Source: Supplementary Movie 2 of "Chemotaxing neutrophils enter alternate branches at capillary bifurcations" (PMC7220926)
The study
The authors film neutrophils moving through branching capillaries in living mice, and human neutrophils in branching microfluidic channels, to learn how cells travelling close together are distributed at forks.

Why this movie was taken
It is part of the in vivo observations. It shows the popliteal lymph node of anaesthetised adult mice after Staphylococcus aureus was injected into the footpad, imaged by multiphoton microscopy (830 nm excitation). Neutrophils are in the GFP channel (green; the text does not name the mouse reporter line). The vessels are labelled with injected TRITC-dextran (red). The movie opens with a title card, "Section #7-14 mouse lymph nodes"; these are eight numbered sections (8 mice are reported for lymph node). Yellow dashed squares mark places where pairs of neutrophils arrive at capillary bifurcations. A 62 µm scale bar is printed in the last frame; other sections may differ. The frame interval is not stated, and no clock is visible in the frames seen.

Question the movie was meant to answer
When two neutrophils reach a capillary bifurcation one after the other, which branch does each one take?

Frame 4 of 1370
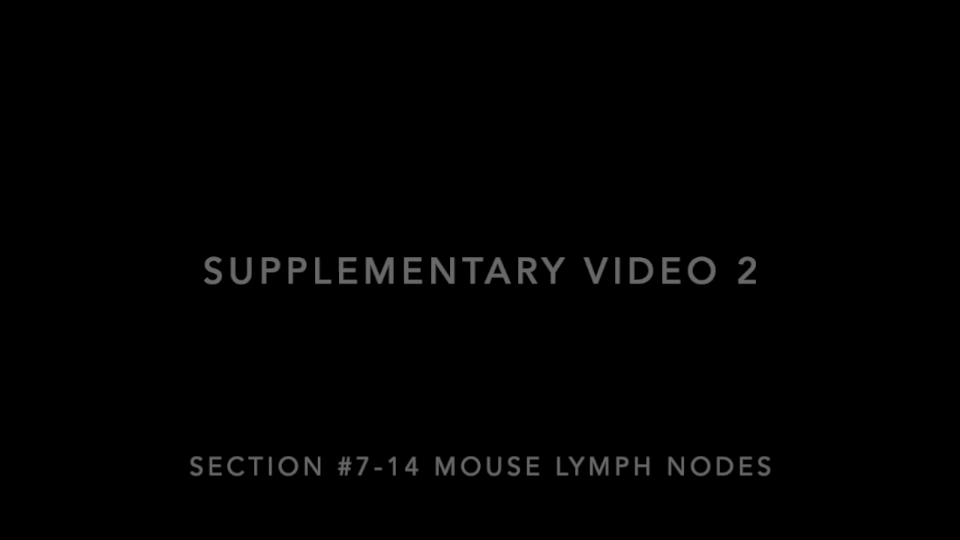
The system is the blood supply of a mouse popliteal lymph node, the node that drains the footpad, after *Staphylococcus aureus* was injected there. From other work, bacteria or their products reach such a node through lymph, and macrophages and stromal cells release chemokines and cytokines that draw neutrophils from the blood. Those neutrophils, marked here by GFP, can slow on activated endothelium, adhere through integrins, crawl on an actin-driven front and cross the vessel wall. TRITC-dextran fills the plasma and so outlines the lumen of the branching capillaries.

A neutrophil is about as wide as a capillary, so it must deform to pass and can partly plug the branch it enters. At a fork, flow, branch width and chemoattractant would all bias its path. The experiment asks whether the first cell also alters the choice of the second: the follower might take the same branch, the other one, or choose independently. A leader could probably act by raising hydraulic resistance or by depleting local attractant.

The state of the tissue is still unknown, because this frame is only the title card announcing lymph node sections 7–14; no neutrophil or vessel is visible yet.

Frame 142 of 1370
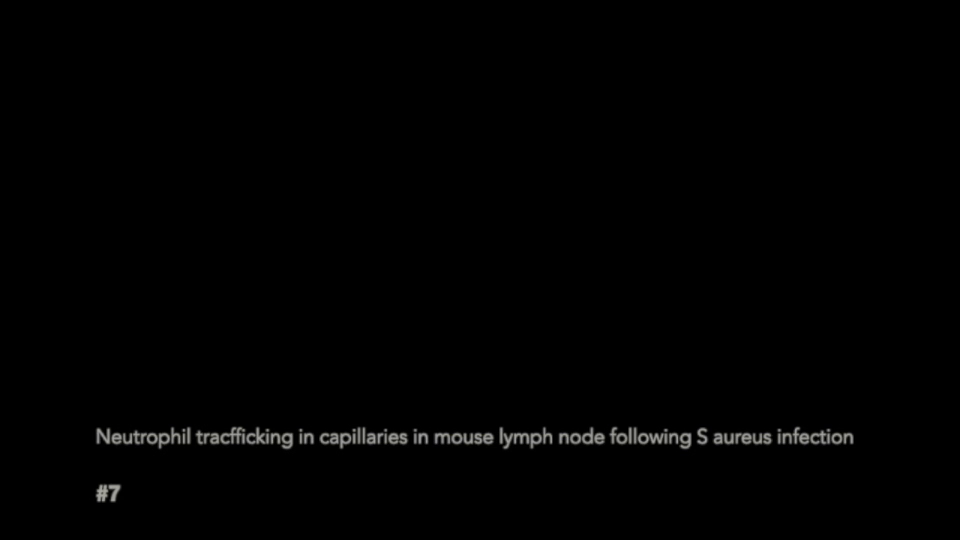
No neutrophil or vessel has appeared yet, so the node's response is still unseen. The only new information is the caption for section 7, which describes neutrophils trafficking in lymph node capillaries after *S. aureus* infection.

The caption therefore concerns cells still inside the blood vessels; it does not say whether others have already left. From other work, neutrophils entering inflamed lymph nodes from blood leave mainly through high endothelial venules [PMC4401519], downstream of the capillaries. A choice at a capillary fork would therefore probably decide which part of the vascular bed a neutrophil reaches, and so where it could later adhere and leave.

When section 7 begins, a cell that squeezes through slowly, filling the lumen, would be able to change the flow met by its follower. A cell swept quickly through a wide vessel would have much less influence.

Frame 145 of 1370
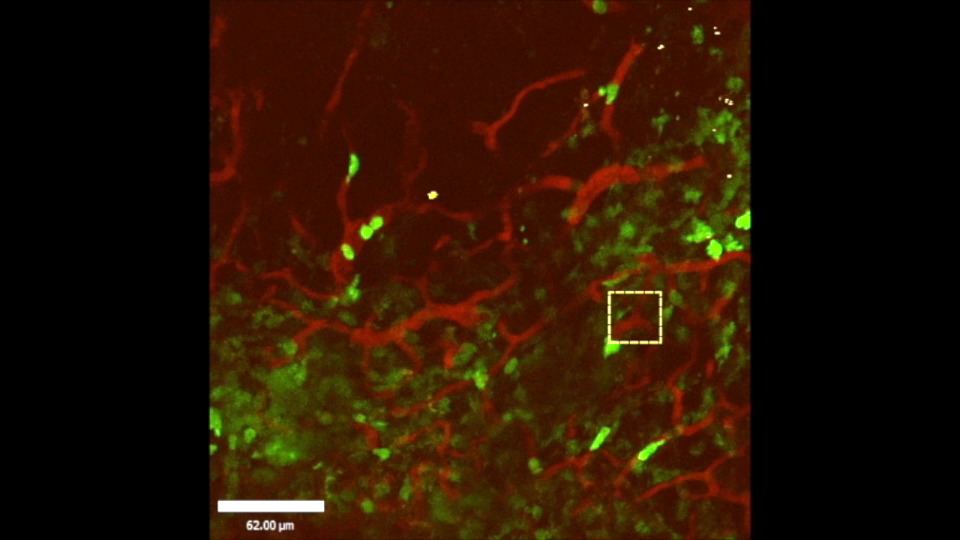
The infected node now comes into view with plasma filling a branching capillary network, and some GFP-bright cells lie in or along those vessels. By the 62 µm bar, most lumens are roughly 4–7 µm wide. Two bright cells near the lower vessels are rod-shaped, about 17 µm long and 5 µm wide, as expected if narrow walls mould them, whereas three rounded cells sit along a wider vessel. The rods could therefore obstruct flow more, although crawling would also elongate them.

Many dimmer GFP cells lie between the vessels, so the GFP population is not confined to the blood. These could be neutrophils that have already left the vessels, other myeloid cells expressing the reporter, or cells out of focus.

The marked fork holds dextran, so plasma reaches it. A bright cell lies just beside it, probably a candidate to enter, but one image cannot show its direction or any branch choice.

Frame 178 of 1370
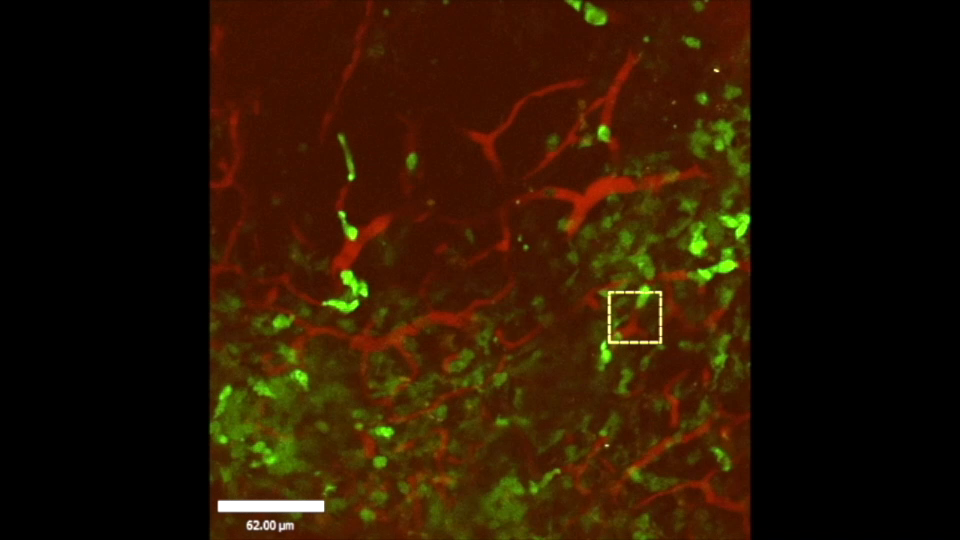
Two neutrophils pass through the marked fork in close succession and take the same branch. A dimmer cell enters along the stem beside the bright cell noted earlier, reaches the junction, turns into the upper limb and leaves along it. It has cleared the junction by the time a brighter cell, emerging beside the same waiting cell, stretches in along the stem, turns and exits by that upper limb too. At least one bright cell stays behind, so the entrance held more than one cell.

Dextran fills the junction again between the two passages and after the second, so any plug was temporary. A leader that had already moved on might leave too little resistance to divert its follower, and the other limb may have offered less flow or weaker attractant.

Elsewhere, the rounded cells of the wider vessel shift to its ends, one pushes a thin process into a capillary there, and another neutrophil lengthens until it spans about 25 µm of a thin capillary. Narrow walls mould them, but active crawling probably contributes.

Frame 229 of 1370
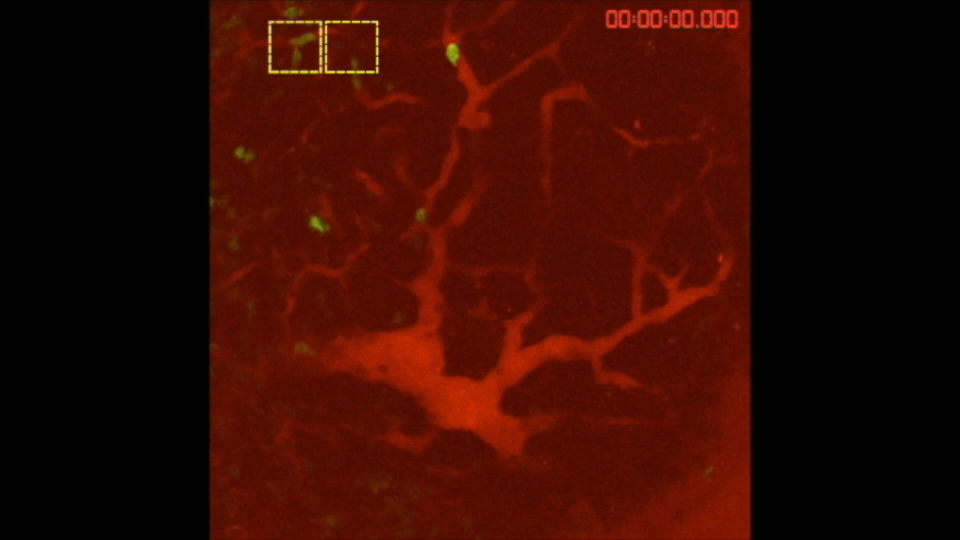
This is a different node field, section 8, so nothing here continues the cells of section 7. Its clock reads zero, and no movement can be judged yet. Far fewer GFP-bright cells are present, and most are dim and scattered. That could mean an earlier or weaker influx, a region away from the main infiltrate, or lower signal.

Narrow vessels join a wide, dextran-filled trunk, probably a collecting venule, though flow direction is not visible. In the trunk a neutrophil would hardly alter resistance, whereas one bright cell nearly fills the lumen of a thinner branch and could impede plasma there.

Both marked forks lie among the finest vessels. In one, two elongated GFP cells lie close together at an angle, as though in different limbs of the fork; either could be arriving or leaving. Another cell lies at the lower edge of the neighbouring fork. If these forks connect, a plug in one could alter flow in the other.

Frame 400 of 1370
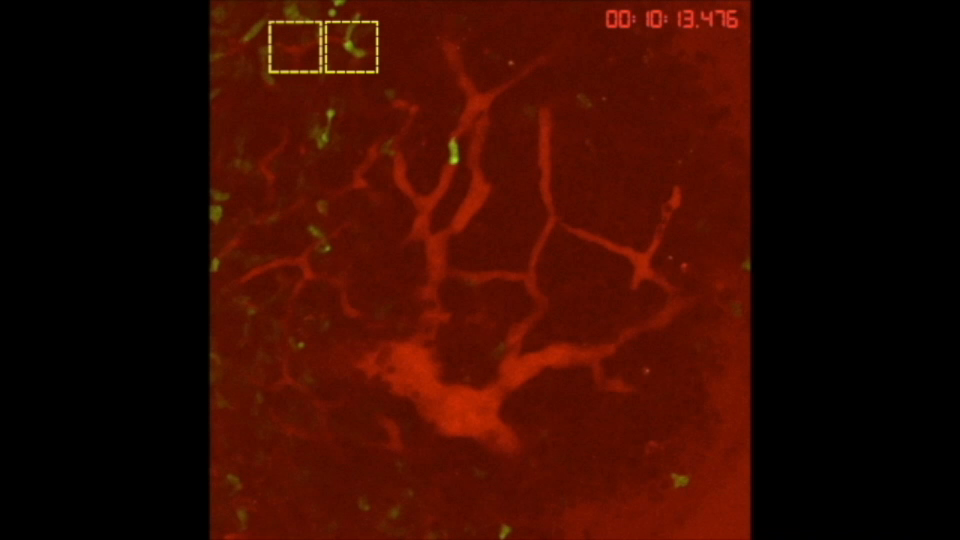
Neutrophils here travel at crawling rather than blood-flow speed, and at the first marked fork a close pair splits. Its leader, lying across the junction, draws back from one limb and by about three and a half minutes has left by the opposite one. The follower waits in the stem, backs off a little, then rounds the junction into the limb the leader vacated, and dextran refills the fork. The follower may have avoided the limb its leader still occupied.

That limb runs straight into the second marked fork, where a brighter cell has come up from another vessel, paused and turned into a far limb. The follower arrives at about six and a half minutes, branches into a Y at the junction, then withdraws one arm and settles in the other far limb. Near ten minutes the brighter cell backs toward the junction, so the two overlap.

Nearer the trunk, the bright cell noted earlier takes ten minutes to descend a few body lengths, rounds up at its fork, then lengthens into a rod in one branch. A dimmer cell climbs that same branch from below, backs out of it, and by five minutes is climbing the neighbouring limb instead. Such reversals and opposite travel suggest actin-driven crawling rather than carriage by one shared flow, although flow was not seen. Extra GFP cells nearby could be recruitment or focal drift.

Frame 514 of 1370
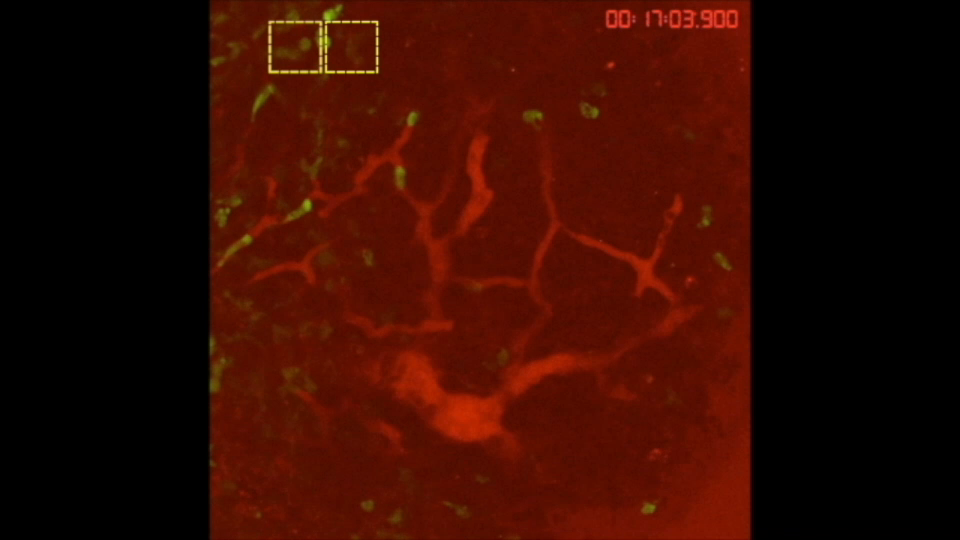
Neutrophils keep crawling inside the capillaries and can turn against their own heading. The bright cell finishes its descent in about three and a half minutes, broadens across the next junction for roughly a minute, then, instead of taking the stem toward the trunk, turns sharply and climbs the other limb. Travelling toward and then away from the trunk, it was probably steered by its own actin-driven motility, perhaps by an attractant gradient, although opposite flow in the two limbs remains possible.

The dimmer cell that entered this limb earlier is several body lengths ahead, so the bright cell repeats its path, with dextran filling the gap. Nearer the node's crowded side, another rod-shaped neutrophil advances along a thin capillary and a second follows it; neither yet shows a branch choice.

At the second marked fork, the brighter cell continues to back out of its limb, fills the junction and probably extends into the segment joining the two forks, while the other cell keeps the remaining limb. Their first choices were therefore different but not final. Both then fade along with their vessels; vessels fade and return elsewhere too, suggesting focal shifts rather than plugging.

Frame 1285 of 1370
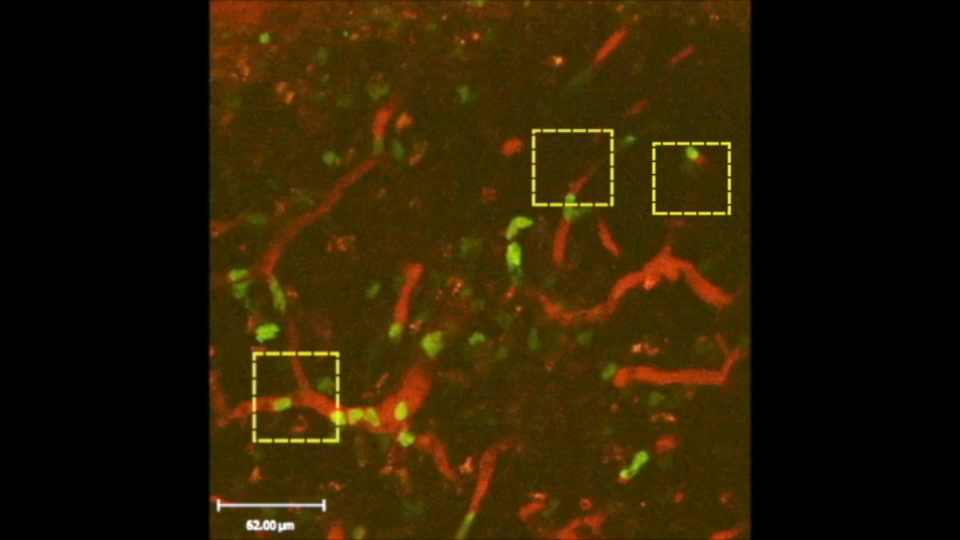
Neutrophils in the fields shown since section 8 split at some forks and share a limb at others. In section 11 two touching cells reach the marked fork together; the leader turns into one far limb and the follower, while the leader is still near, takes the other. In section 9 a dim follower reaches a fork after its leader and probably bends into the free limb. At a second fork there, cells arriving from different limbs meet head-on; one goes on into the third limb and the other heads down the stem.

Other cells repeat a route. In section 12 a bright cell extends into both limbs of one fork, withdraws one arm and follows the limb used by a dimmer cell; beyond the next fork it first tries another limb, then also takes that cell's branch. In section 13 a cell backs out of a thinner limb and goes down a thicker one, and two cells arriving from the third limb follow it as a train. Such branched shapes suggest that a neutrophil tests both routes with competing actin-driven fronts, so attractant and resistance could both sway it.

This last field, section 14, is section 10 shown again with an extra fork marked, so its cells count once. Three cells, each about 10 µm long, stand almost touching in a vessel of similar width beside a marked fork, and another neutrophil occupies one far limb, which could raise resistance there.

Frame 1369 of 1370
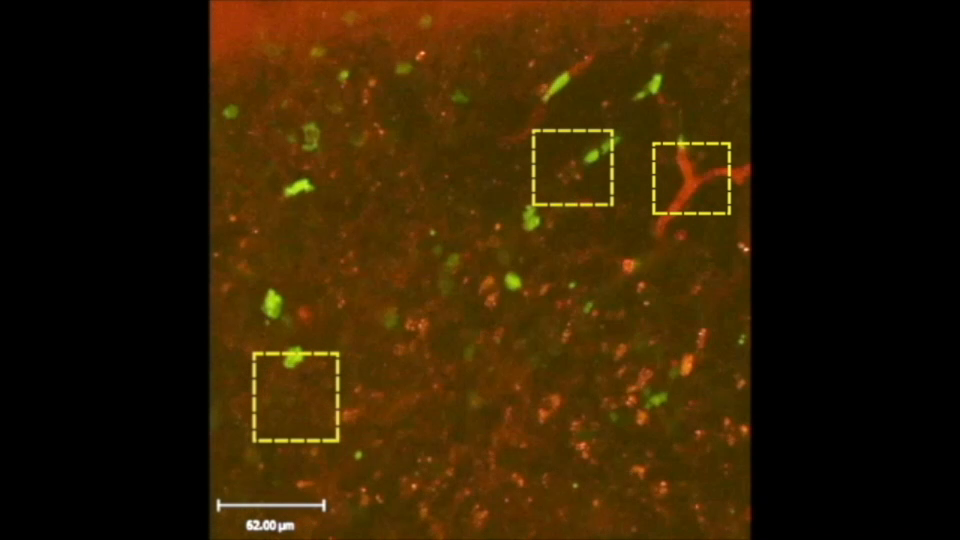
Neutrophils in this field split at two marked forks, and cells that meet head-on stop or back away. At the fork beside the queue, the cell in the far limb moves into the junction and climbs the upper limb. The first queued cell follows it there. The second, arriving close behind while the first is still in the upper limb, takes the limb now empty, and dextran refills the fork. The third has not chosen before the vessels fade. This fits a follower diverted by its immediate leader, whether by resistance or by depleted attractant.

At the central fork, a leader enters one limb and its follower passes it in the other, coming to rest behind a cell already there; no dextran outlines the leader's limb, so that vessel is only inferred. At the small fork near the field's edge, a first, dim cell climbs the stem and probably joins the cell already in one far limb. A second climbs later, meets that resident cell coming down, touches it near the junction and retreats, while the resident withdraws into its own limb and dextran fills all three.

A train of about three cells advances round a curved vessel until a fourth comes toward it; they close up end to end, then the group backs away by about 15 µm. Contact or trapped fluid may halt them. Most other vessels vanish while the small fork sharpens, suggesting focal drift rather than vascular shutdown.

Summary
In the infected lymph node, GFP-positive neutrophils travel through dextran-filled capillaries mostly 4–7 µm wide, so a cell can lengthen into a rod and briefly fill a lumen. Section 8 has its own clock: over about 10 minutes one bright neutrophil descends only a few body lengths, and by 17:04 it has paused at a junction and climbed another limb behind a second cell. This pace, with reversals and Y-shaped cells that extend into two limbs at once, suggests crawling or slow squeezing, not free carriage by blood. At forks some close pairs split (sections 8, 11 and 10/14) and others share a branch (sections 7, 12 and 13). Cells that meet head-on stop or separate. Dextran usually refills a fork once cells leave, so plugging is brief. From other work, chemoattractants and adhesion probably guide such cells, while flow and lumen width bias their route; neither attractant nor flow was measured here. Many vessels fade as focus drifts. Section 14 (frames 1285–1369) shows the same field and events as section 10 (frames 730–814), so its cells count once.

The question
A follower often takes the branch its leader did not, but not always. Pairs split at the first marked fork of section 8 (frames 229–325), in section 11 (frames 901–928), and in section 10/14 at the queue's fork (frames 1300–1330) and the central fork (frames 1288–1321, where the leader's vessel is not outlined). A split is probable in section 9 (frames 568–622). At the second fork of section 8 two cells arriving from different vessels first take different limbs (frames 331–379), then one backs out. Followers repeat the branch in section 7 (frames 151–178), section 12 (frames 1015–1060, after trying another limb at the second fork) and section 13, where three cells form a train (frames 1192–1234). Head-on meetings in sections 9 and 10/14 do not test the question. The queue's second cell chose differently while its leader was still close, whereas the follower in section 7 repeated a branch its leader had already cleared. That fits a short-lived influence of the leader, but spacing, flow and lumen width were not controlled and the pairs are few, so the movie alone does not establish a rule or its cause.

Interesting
1. A neutrophil reverses its heading at a junction, moving toward and then away from the trunk (section 8, frames 400–514); another backs out of one limb into its neighbour (frames 277–325), and one backs out of a thinner limb in section 13 (frames 1189–1198). This suggests self-steered intravascular crawling, though opposite flow could explain single cases. I am moderately confident. Tracking red cells or beads for flow, with integrin or chemokine-receptor blockade, would separate these.

2. Clusters of dextran-like puncta lie outside obvious vessels in the last field (frames 1285–1369). Macrophages may have taken up leaked tracer, which would imply permeable vessels; autofluorescence is possible. Confidence is low to moderate. Imaging before dextran injection, with macrophage labels and differently sized dextrans, would test this.

3. A train of about three neutrophils meets a fourth coming the other way in a curved vessel, closes up end to end and then backs off by about 15 µm (frames 1315–1360); a head-on pair at a nearby fork also separates (frames 1339–1354). Contact or trapped fluid may halt the cells, while mutual attraction, for example through LTB4 as in tissue swarms [PMC7372224], may hold the train together. I am fairly sure of the events but unsure of the cause. Compare cell spacing with local flow, with and without LTB4-receptor blockade.

